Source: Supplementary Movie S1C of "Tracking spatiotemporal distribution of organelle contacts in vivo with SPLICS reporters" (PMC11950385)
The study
The authors use SPLICS, split-GFP reporters of contact sites between two organelles, to compare four kinds of contact in zebrafish neurons, fly wing neurons and a mouse motor neuron-like cell line.

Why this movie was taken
It belongs to the zebrafish time-lapse set, one movie per reporter. It shows an axon of a Rohon-Beard (mechanosensory) neuron in a living, anaesthetised embryo about 24 h after fertilization, transiently expressing a reporter through GAL4/UAS. By panel order this should be the short-range peroxisome-mitochondria reporter (PO-MT); the file itself does not label it. Green is GFP reconstituted where the two organelles are close together. The construct also carries cytosolic DsRed, but only green is visible in the frames supplied. Single panel, confocal, raw images, 27 frames. The methods give 3–6 s between frames for 2 min in total; the exact interval of this file is not stated and no clock is printed. Scale bar 10 µm.

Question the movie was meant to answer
How does the contact-site signal in the axon behave over time, and do any signals change position?

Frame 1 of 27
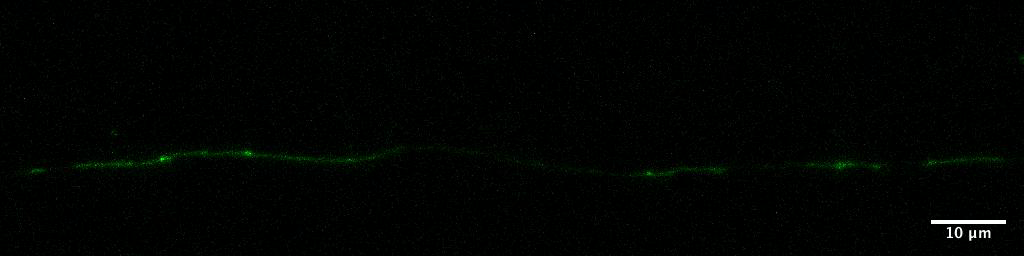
A Rohon-Beard mechanosensory neuron supports its long, thin axon by moving organelles along microtubules: in axons generally, kinesins carry mitochondria outward, dynein brings them back, and many mitochondria stay anchored where ATP and calcium buffering are needed. Peroxisomes, which share lipid oxidation and redox work with mitochondria, can be tethered to them a few nanometres apart. If this is the peroxisome-mitochondria reporter, as panel order suggests, each organelle's surface carries one GFP fragment, and fluorescence appears only where the membranes come close enough for the fragments to join. The movie asks whether these contacts stay put or travel, which would probably mean the tethered pair moves as a unit. Split GFP generally separates poorly once joined, so the signal may outlast a contact.

At the start, contacts are unevenly spread along roughly 130 µm of axon. A few compact puncta, two of them in the close-up about 11 µm apart, stand out from dimmer, elongated stretches several micrometres long. The puncta are probably concentrated contact sites; the stretches could be reporter spread along mitochondria, several unresolved contacts, or diffuse background. Dark gaps may lack contacts or simply lie out of focus. One frame cannot show which sites are mobile.

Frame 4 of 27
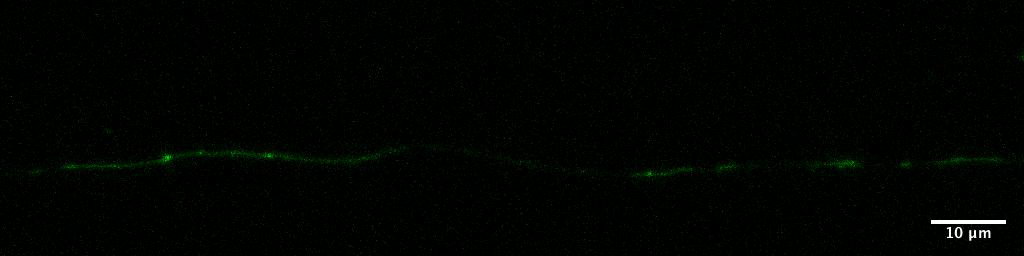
The axon holds some contact sites in place while moving others, so this population is mixed. The punctum at the first bend and the one at the near end of the mid-axon stretch barely shift, so the field is not simply drifting and these organelles are probably anchored.

Toward the scale-bar end, a small contact signal pulls away from the tip of a bright stretch and advances about 4 µm over three uneven steps, roughly 0.2–0.4 µm/s at the stated frame rate. Just ahead of it, a spot at the near end of the next stretch moves the same way, nearly 4 µm in two intervals. Both courses suit motor-driven transport of tethered peroxisome-mitochondrion pairs, though the partners themselves are not labelled. The second upstream punctum stays put for three frames, then appears about 3 µm farther along: a fast run, or one signal fading as another appears.

The mid-axon stretch also opens a gap, leaving a short fragment. Two neighbouring mitochondria separating, mitochondrial fission or a focus change could each explain it. Without the cell body in view, outward and inward travel cannot be told apart.

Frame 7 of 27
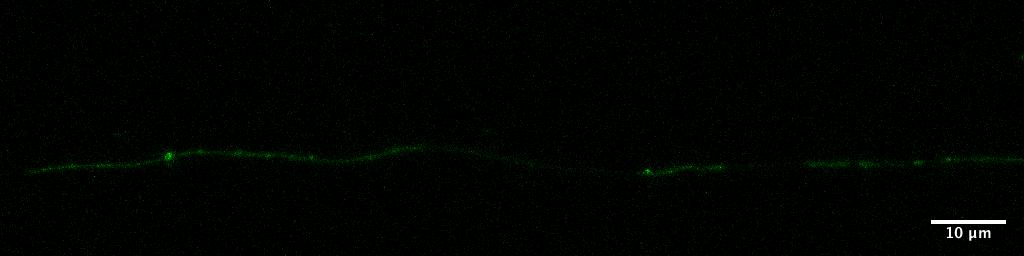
The axon now moves contact-site signal both ways while holding other sites still, as expected if kinesin and dynein both work on these organelles. The spot at the near end of the stretch beyond the small contact, which had been heading toward the scale-bar end, turns and comes back about 1.5 µm over two intervals. The mid-axon fragment likewise shifts about 2 µm outward, then returns roughly 3 µm and closes the gap with its parent stretch. The earlier gap therefore need not mean fission.

The small signal near the scale-bar end covers another 1.3 µm or so, then almost stops in the gap before the next bright stretch, advancing only about 0.4 µm over two intervals. Motors detaching, competing motors or local docking could each cause this.

The upstream punctum's signal reappears about 4 µm farther along, pauses, then shows up nearly 2 µm beyond, always toward the scale-bar end. That repeated direction strengthens the case for transport, but a contact also remains at the previous stop throughout, so two contacts are probably involved.

Another short piece separates from the bright stretch farther along, then stays nearby. The contacts at the first bend and at the near end of the mid-axon stretch remain anchored.

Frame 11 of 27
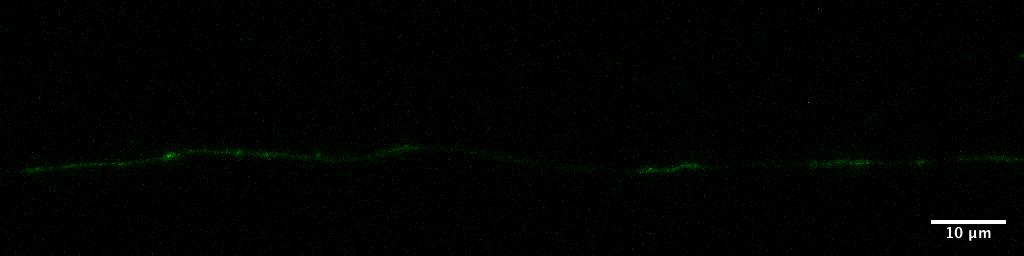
The axon keeps moving contact-site signal away from the scale-bar end, so the reversal is sustained and traffic here probably runs both ways. The small signal that had slowed is now parked, staying within about 0.3 µm. The returning spot beyond it approaches by another 1.5 µm over two intervals, completing about 3 µm of backward travel, then is no longer separate as the parked contact briefly brightens and the gap behind widens. The two have probably met; whether they fused or merely overlapped cannot be resolved, and the brightness falls again.

The short piece on the other side drifts slightly away, then slides back into its parent stretch, again suggesting neighbouring mitochondria shifting rather than fission. The mid-axon stretch draws in its far end by about 3 µm toward its anchored end, by compaction or backward sliding of an organelle.

The upstream punctum advances another 1.5 µm, then pauses. Both anchored contacts hold position but dim, which bleaching or focus could explain.

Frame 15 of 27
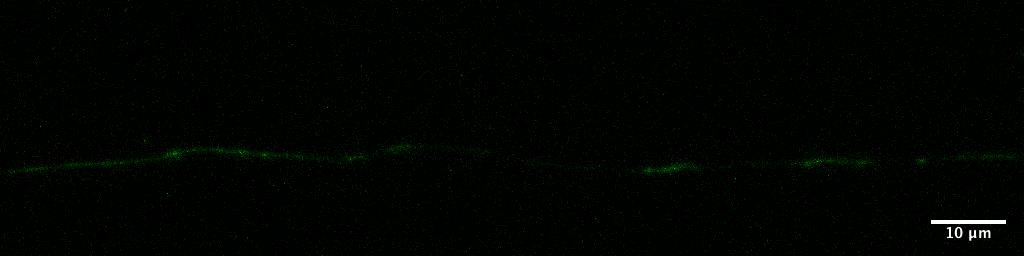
The axon now mainly rearranges contact signal within its existing stretches rather than sending it far. The bright stretch near the parked contact spreads from about 8 to 10 µm: its end facing that contact advances roughly 1 µm and then slips partly back, while a denser patch forms at the opposite end and shifts a little away. Gaps open between its patches without a clean break, so it probably comprises several mitochondria carrying contacts, jostling in both directions; one organelle elongating would look similar.

The mid-axon stretch goes on compacting: its denser far part moves 2–3 µm toward the anchored end, leaving only faint signal behind, so that backward sliding has not stopped. The parked contact stays within about 0.3 µm and remains separate, which suggests docking.

Upstream, faint signal lies about 1.5 and then 2.5 µm beyond the punctum's last pause, and finally about 4 µm beyond it. Those positions suit one advancing contact, but I cannot assign them to it, because a spot also appears just behind the old position one frame earlier. The first-bend contact creeps nearly 1 µm toward the scale-bar end while its neighbours stay, and looks fainter and more diffuse, so its anchor is not rigid.

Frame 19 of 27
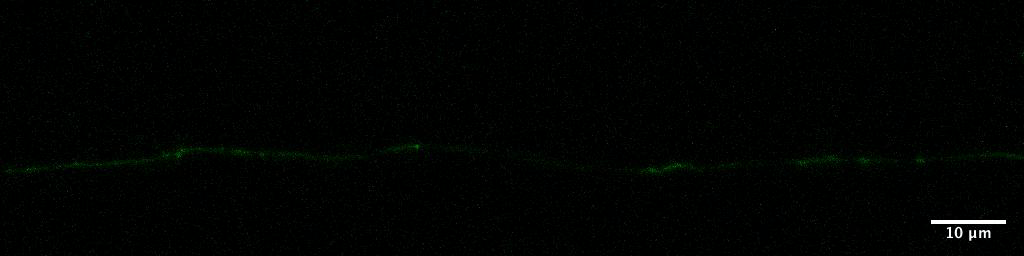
The axon probably sends one travelling contact through the next stretch of signal, which best fits transport of a tethered organelle pair. The short upstream piece pauses for one interval, then its brightest part advances nearly 3 µm in the next, again toward the scale-bar end. One frame later it is no longer separate, just as a bright spot stands about 2 µm farther on, in the near end of that neighbouring stretch. A compact spot of matching brightness then appears at the stretch's far end, about 3 µm beyond. These regular steps are most simply one contact passing through, about 5 µm in two intervals, though a resident contact coming into focus is not excluded.

Elsewhere, the axon holds its contacts locally. The patch facing the parked contact drifts about 1 µm toward it, then slides back, while the parked contact stays docked. The opposite end of that stretch slips nearly 1 µm the other way. The mid-axon stretch resolves into two denser spots about 4 µm apart without leaving its site, consistent with separate contact clusters. The first-bend contact creeps on slightly and blurs. Overall dimming is more likely bleaching or focus than contacts dissolving.

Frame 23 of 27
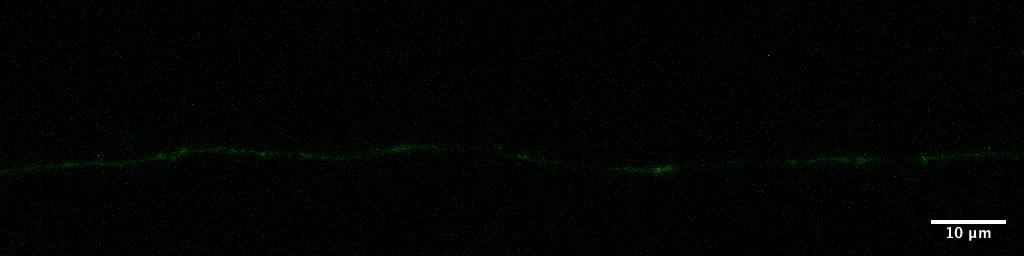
The axon is now sending one contact on a sustained run, the clearest transport so far. The compact spot at the far end of the upstream stretch leaves it and moves toward the scale-bar end in four successive steps of roughly 3 to 5 µm, about 14 µm in all. The stretch itself stays behind, so this spot was a mobile contact, not a resident one coming into focus. At the stated frame rate it averages about 0.6–1.2 µm/s, in the range of microtubule motors in other axons, and the reporter staying compact fits a tethered pair travelling as one cargo.

Ahead of it, the mid-axon stretch pulls back its far end by about 3 µm while faint signal spreads from its near end toward the arriving contact, so its earlier anchoring looks looser. The patch facing the parked contact slides about 1 µm toward it and back. The parked contact shifts only about 0.5 µm, probably still docked.

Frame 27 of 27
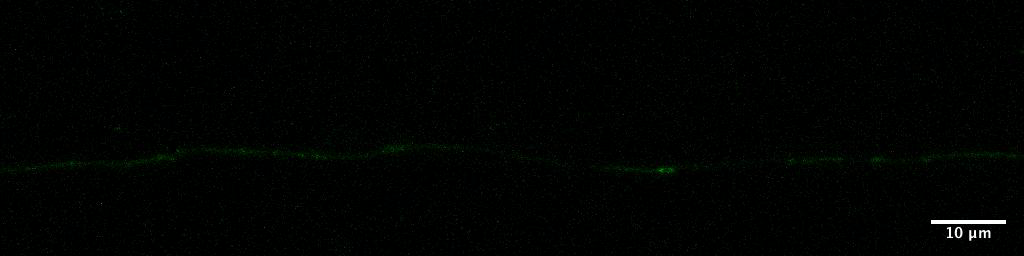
The axon may bring the running contact up to the mid-axon stretch, but its identity is uncertain over this last leg. A spot of similar brightness next appears about 9 µm farther on, roughly 1.5–3 µm/s at the stated frame rate, well above the 0.6–0.8 µm/s averages of fast mitochondrial runs in these neurons (PMC6579510). It sits where faint signal from the mid-axon stretch now reaches, so it could instead be the leading tip of that outgoing signal. It advances less than 1 µm, then disappears as a patch beside the stretch's brightest contact brightens about 7 µm on for one frame; onward travel, merging or fading would each fit. Mitochondria in these axons pause more often beside a stationary one (PMC6579510). The brightest contact itself creeps about 0.5 µm toward the scale-bar end, so it is held loosely.

Nearer the scale-bar end, the patch facing the parked contact moves about 2 µm toward it, separates from its stretch and this time does not slide back. The parked contact stays put but dims in the last frame.

Overall, the axon keeps most contacts local while a few travel in runs and pauses, probably as tethered organelle pairs; the lone reporter cannot confirm that.

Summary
The neuron distributes organelles along its axon by motor transport and local anchoring. The reporter, probably peroxisome-mitochondria, lights up where the two membranes come close. Times assume 27 frames fill 2 min (about 4.6 s per frame).

Most contact signal stayed in local stretches. By about 30 s, one small contact had left a bright stretch near the scale-bar end, travelled 5–6 µm and slowed; it then stayed parked. Just ahead of it, another spot ran nearly 4 µm the same way, then turned at about 18 s and came back about 3 µm by 37 s to meet the parked contact, so traffic ran in both directions. An upstream punctum probably advanced in runs and pauses. Resident stretches spread, split and slid, and the mid-axon stretch compacted toward its near end. From about 83 to 102 s, a compact contact ran about 14 µm; a similar spot then appeared 9 µm on, beside the mid-axon stretch, and was no longer separate two frames later.

Anchoring was loose: the first-bend contact crept about 2 µm toward the scale-bar end before blurring, and the brightest mid-axon site, still for about 80 s, ended about 2 µm from its start. Gradual dimming, to just under 60% of the starting signal, probably reflects bleaching or focus.

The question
The movie answers partly. Some contact signals clearly change position: a small contact separates and travels in frames 1–7, a second spot goes out and returns in frames 2–9, and another makes a sustained run in frames 19–23, probably starting by frame 17. Others remain local: the parked contact drifts less than 1 µm from frame 7 onward, and the mid-axon stretch keeps its general site while its far end draws in and faint signal spreads from its near end. Contact signal is therefore mixed, mostly local with a few mobile sites.

The movie does not establish contact lifetime, because split GFP may outlast contact (PMC5988678) and brightness falls overall. Nor does it show the organelles, which direction leads to the cell body, or the mobile fraction. Identity is uncertain during large jumps, including the final approach in frames 24–27, and the reporter's identity rests on panel order.

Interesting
Travelling contacts stop near resident signal. The parked contact halts near another stretch, and the long run may end at the mid-axon stretch. Mitochondria in zebrafish Rohon-Beard axons pause more often near a stationary mitochondrion (PMC6579510), so these could be docking sites, perhaps with local calcium or anchoring proteins. Confidence is low, with only two cases, one of uncertain identity. Test by imaging mitochondria, peroxisomes and calcium together, and by disrupting mitochondrial anchors.

Patches slide 1–3 µm and often return. Opposing kinesin and dynein could pull on tethered organelles, though elastic anchoring or focus could contribute. Confidence in the back-and-forth motion is fairly high, since one spot's turn can be followed over eight frames; in its cause, low. Test with faster imaging in several focal planes, with each motor impaired.

The running contact stays fairly compact at roughly 0.6–1.2 µm/s, overlapping fast mitochondrial runs in these neurons (PMC6579510). A peroxisome may ride on a mitochondrion, or the reporter may itself hold the pair together. Confidence in motor transport is fairly high; in co-transport, moderate. Test by labelling both organelles, comparing their co-movement with and without the reporter, and using a reversible contact sensor.

